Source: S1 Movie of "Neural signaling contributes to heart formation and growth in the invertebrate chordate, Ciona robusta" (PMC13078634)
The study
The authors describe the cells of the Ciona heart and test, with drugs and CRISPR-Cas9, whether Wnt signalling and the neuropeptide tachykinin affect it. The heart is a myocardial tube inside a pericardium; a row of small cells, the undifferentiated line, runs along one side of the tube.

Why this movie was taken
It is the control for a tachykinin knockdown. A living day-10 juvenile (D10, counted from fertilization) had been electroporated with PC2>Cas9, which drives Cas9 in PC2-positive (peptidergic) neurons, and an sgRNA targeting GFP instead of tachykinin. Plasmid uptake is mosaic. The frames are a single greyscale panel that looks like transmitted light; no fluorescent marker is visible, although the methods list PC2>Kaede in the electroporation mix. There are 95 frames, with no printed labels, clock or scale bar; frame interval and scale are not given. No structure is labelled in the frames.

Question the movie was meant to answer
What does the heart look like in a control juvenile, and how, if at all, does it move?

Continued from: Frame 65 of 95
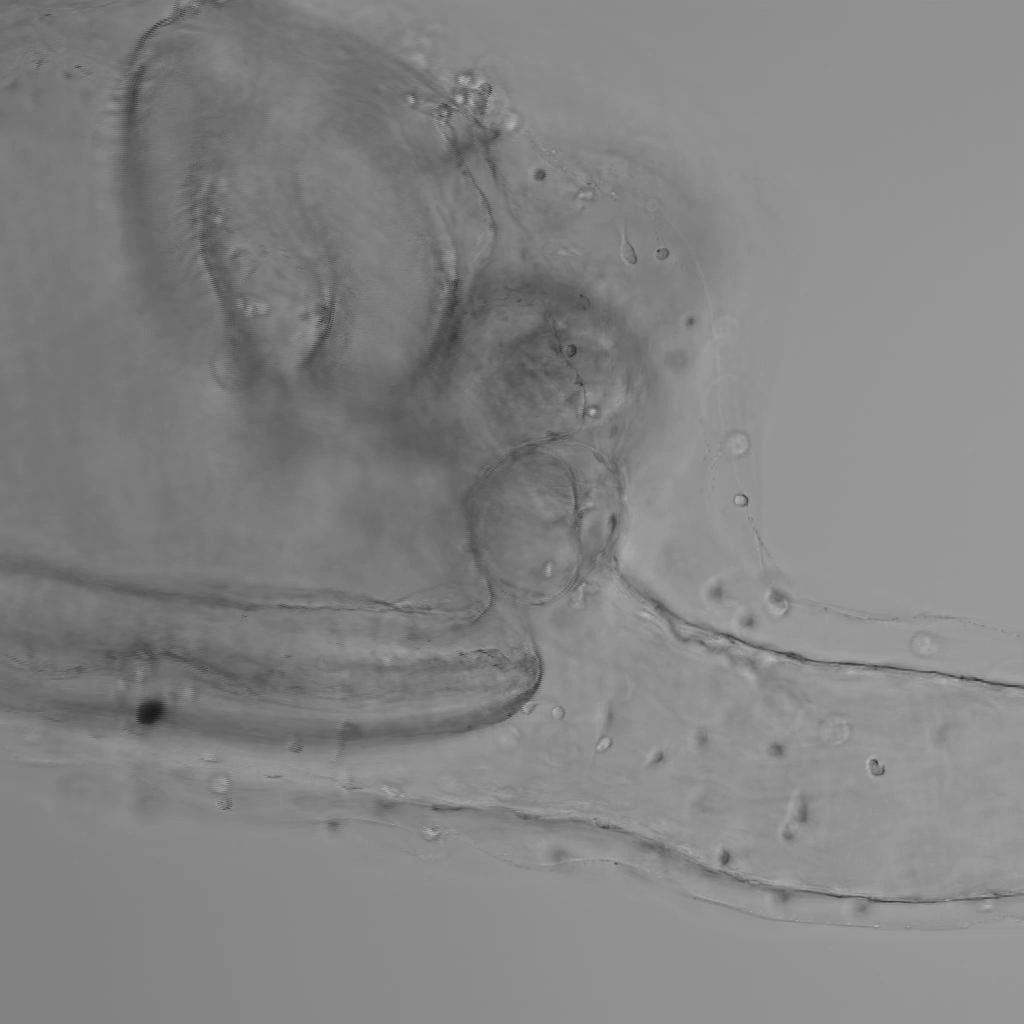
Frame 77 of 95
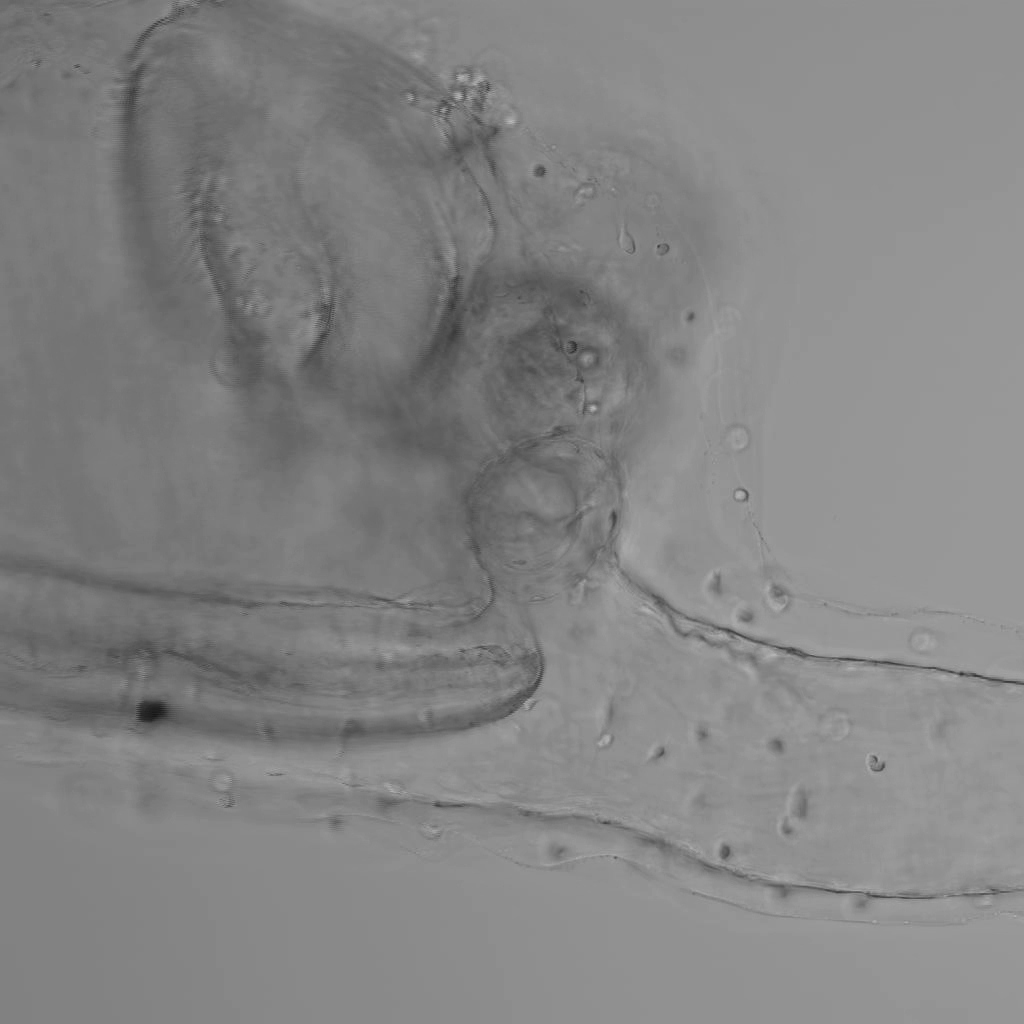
The heart holds a nearly regular cycle, with contractions at 67, 71 and 76, four to five frames apart; the tube is broad at 65-66, 69-70 and 73-74. Small changes in interval probably reflect the pacemaker, although beats faster than the sampling cannot be ruled out.

Each beat repeats the same shapes. At 67, 71 and 76 a waist crosses the tube with the stomach-side part filled out to the pericardium. One frame later, at 68, 72 and 77, the endostyle-side part is narrowed, pleated and drawn off the pericardium. Its myoepithelial cells are probably emptying it into the stomach-side part, which bulges meanwhile. The stalk-facing kink persists at 69 and 73, supporting a standing bend.

Blood continues to approach the heart: a dark haemocyte-like cell beyond the endostyle tip comes nearer to the heart at 73, 74 and 75, and cells under the endostyle mostly shift heartward between frames. Several probable haemocytes lie in the tube at 75-76, one of them in the stomach-side part. This fits entry at the endostyle end and exit on the stomach side. A cell beside the stomach stays in the same place it has held since 37, so it is attached or in still fluid.

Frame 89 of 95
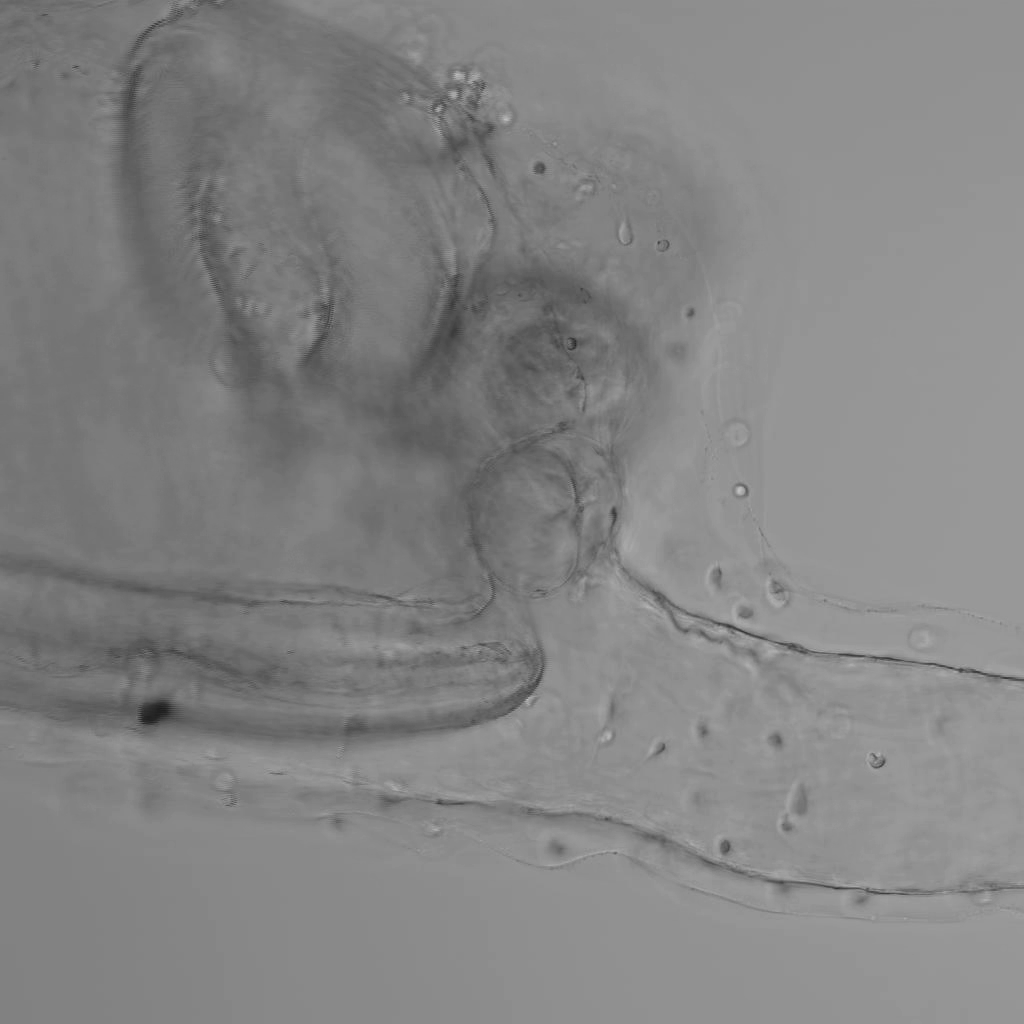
The heart keeps beating through a brief body movement. Around 79-81 the pharynx and stalk shift by a small amount, probably a contraction of body-wall muscle, yet the heart contracts at 82 and 87 with broad phases at 79-80, 84-85 and 89. The intervals, six frames from 76 and then five, are slightly longer than the four to five before, so the pacemaker's timing varies a little. Whether the body movement contributes cannot be told.

The beat at 80-84 is sampled in successive views. The stomach-side part is narrow and the endostyle side full at 80; pleats cross the stomach-side half at 81; at 82 the stomach side bulges over a deep waist; at 83 the endostyle side is folded and emptied; by 84 it has refilled and the stomach side has narrowed. The folds alone seem to shift toward the endostyle, but the two halves fill in near antiphase, so this order also fits blood passing from the endostyle side to the stomach side. The heartward stream seen earlier favours the latter.

At 89 the reopened tube still carries its stalk-facing kink. The cell that had rested beside the stomach since 37 is last seen at 81 and gone at 82, perhaps freed by the body movement.

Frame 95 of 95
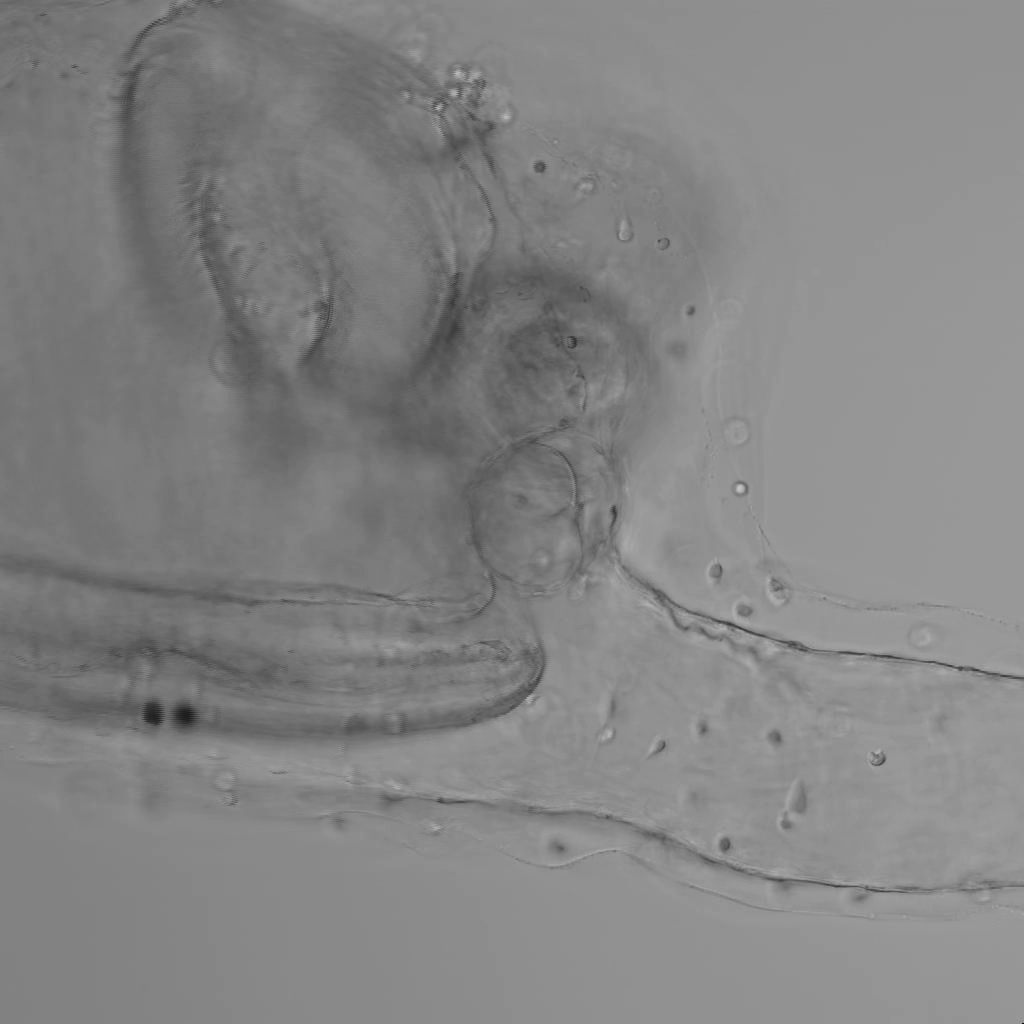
The heart completes one contraction in consecutive views. The myocardial tube is broad at 89-90, creased near the kink at 91, deeply pleated across its middle at 92 with the stomach-side part bulging, partly reopened at 93 and broad again by 94-95. At 93 the endostyle-side end is drawn away from the pericardium, as at 77 and 83. This is the same alternation as in earlier beats: the endostyle side empties as the stomach side fills, then narrows in turn. The folds do not fix the wave direction on their own. Pale bodies, probably haemocytes, lie within the refilled tube at 95.

Along the endostyle, the overlapping dark bodies separate: one stays while the other creeps heartward, leaving a clear gap by 94-95. It moves the same way as the haemocytes have since frame 22, so slow drag by inflowing blood is likely, although mucus transport remains possible.

This control heart therefore beats throughout the movie apart from lulls, with local wringing and refilling, and blood beneath the endostyle reverses once, around 18-22. Tachykinin's role needs the knockdown comparison.

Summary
The heart, identified by position and form, works as a thin, bent myocardial tube inside a pericardial sac. Contracting myoepithelial cells fold and narrow the tube locally, then relax so that it refills. The movie's main event is a change in pumping direction. In frames 1-17 probable haemocytes beneath the endostyle move away from the heart, and beats are slow and uneven, with a lull at 7-9. At 18-21 the tube is almost still and blood stops. From 22 haemocytes move toward the heart (28-30, 37-40, 43-44, 57-58), and a regular beat follows, with contractions near 28, 33, 37, 42, 47, 54, 59, 63, 67, 71, 76, 82, 87 and 92, about five frames apart (range about four to seven). Without a frame interval no rate in seconds can be given, and faster beats cannot be excluded. In each beat the stomach-side and endostyle-side halves fill by turns across a waist, and a stalk-facing kink persists through relaxation.

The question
The movie largely answers the question. The control heart is a rounded pericardial sac holding a bent, thin-walled tube that beats by local wringing and reopening (waist at 37 and 41, broad tube at 39 and 95, a full cycle at 80-84 and 89-95). The pericardium and neighbouring organs move little with each beat, so whole-body squeezing does not explain it. It also shows a pause and a reversal of blood flow (18-22), as known in other tunicate hearts (PMC5160921). Flow implies pumping first from the stomach side toward the endostyle, then the other way; wave direction inside the tube was inferred from flow, because with about five views per beat the folds do not settle it and their apparent shift toward the endostyle late in the movie would by itself suggest the opposite. True rate, pumped volume and the undifferentiated line remain unresolved. One mosaic juvenile with a GFP-targeting guide gives a baseline; it cannot show what tachykinin does.

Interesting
1. Blood flow under the endostyle stops and reverses at 18-22, together with a lull in the heart. I am fairly confident of the flow reversal and moderately confident of the wave direction. Faster imaging with a calcium reporter in the myocardium would show whether pacing switches ends, and comparing knockdowns would show whether tachykinin affects it.

2. Stationary cells outside the heart change shape: one in the stalk goes from angular (1-41) to curled (61-77) to round (95), and a tailed cell beyond the stomach (37, 41) shortens by 95. They may be amoeboid haemocytes or tunic cells, though rotation or focus could contribute. I am moderately confident. Labelled cells, z-stacks and a known frame interval would test this.

3. Large dark bodies beside the endostyle report the stream: one shifts away from the heart at 7-10 and heartward at 22-24; a second arrives heartward at 44-52, overlaps it, and one creeps on heartward at 90-95. They are probably blood-borne and partly stuck, but mucus-borne food is possible. The motion is clear, the identity uncertain. Fluorescent food and a haemocyte label would distinguish them.

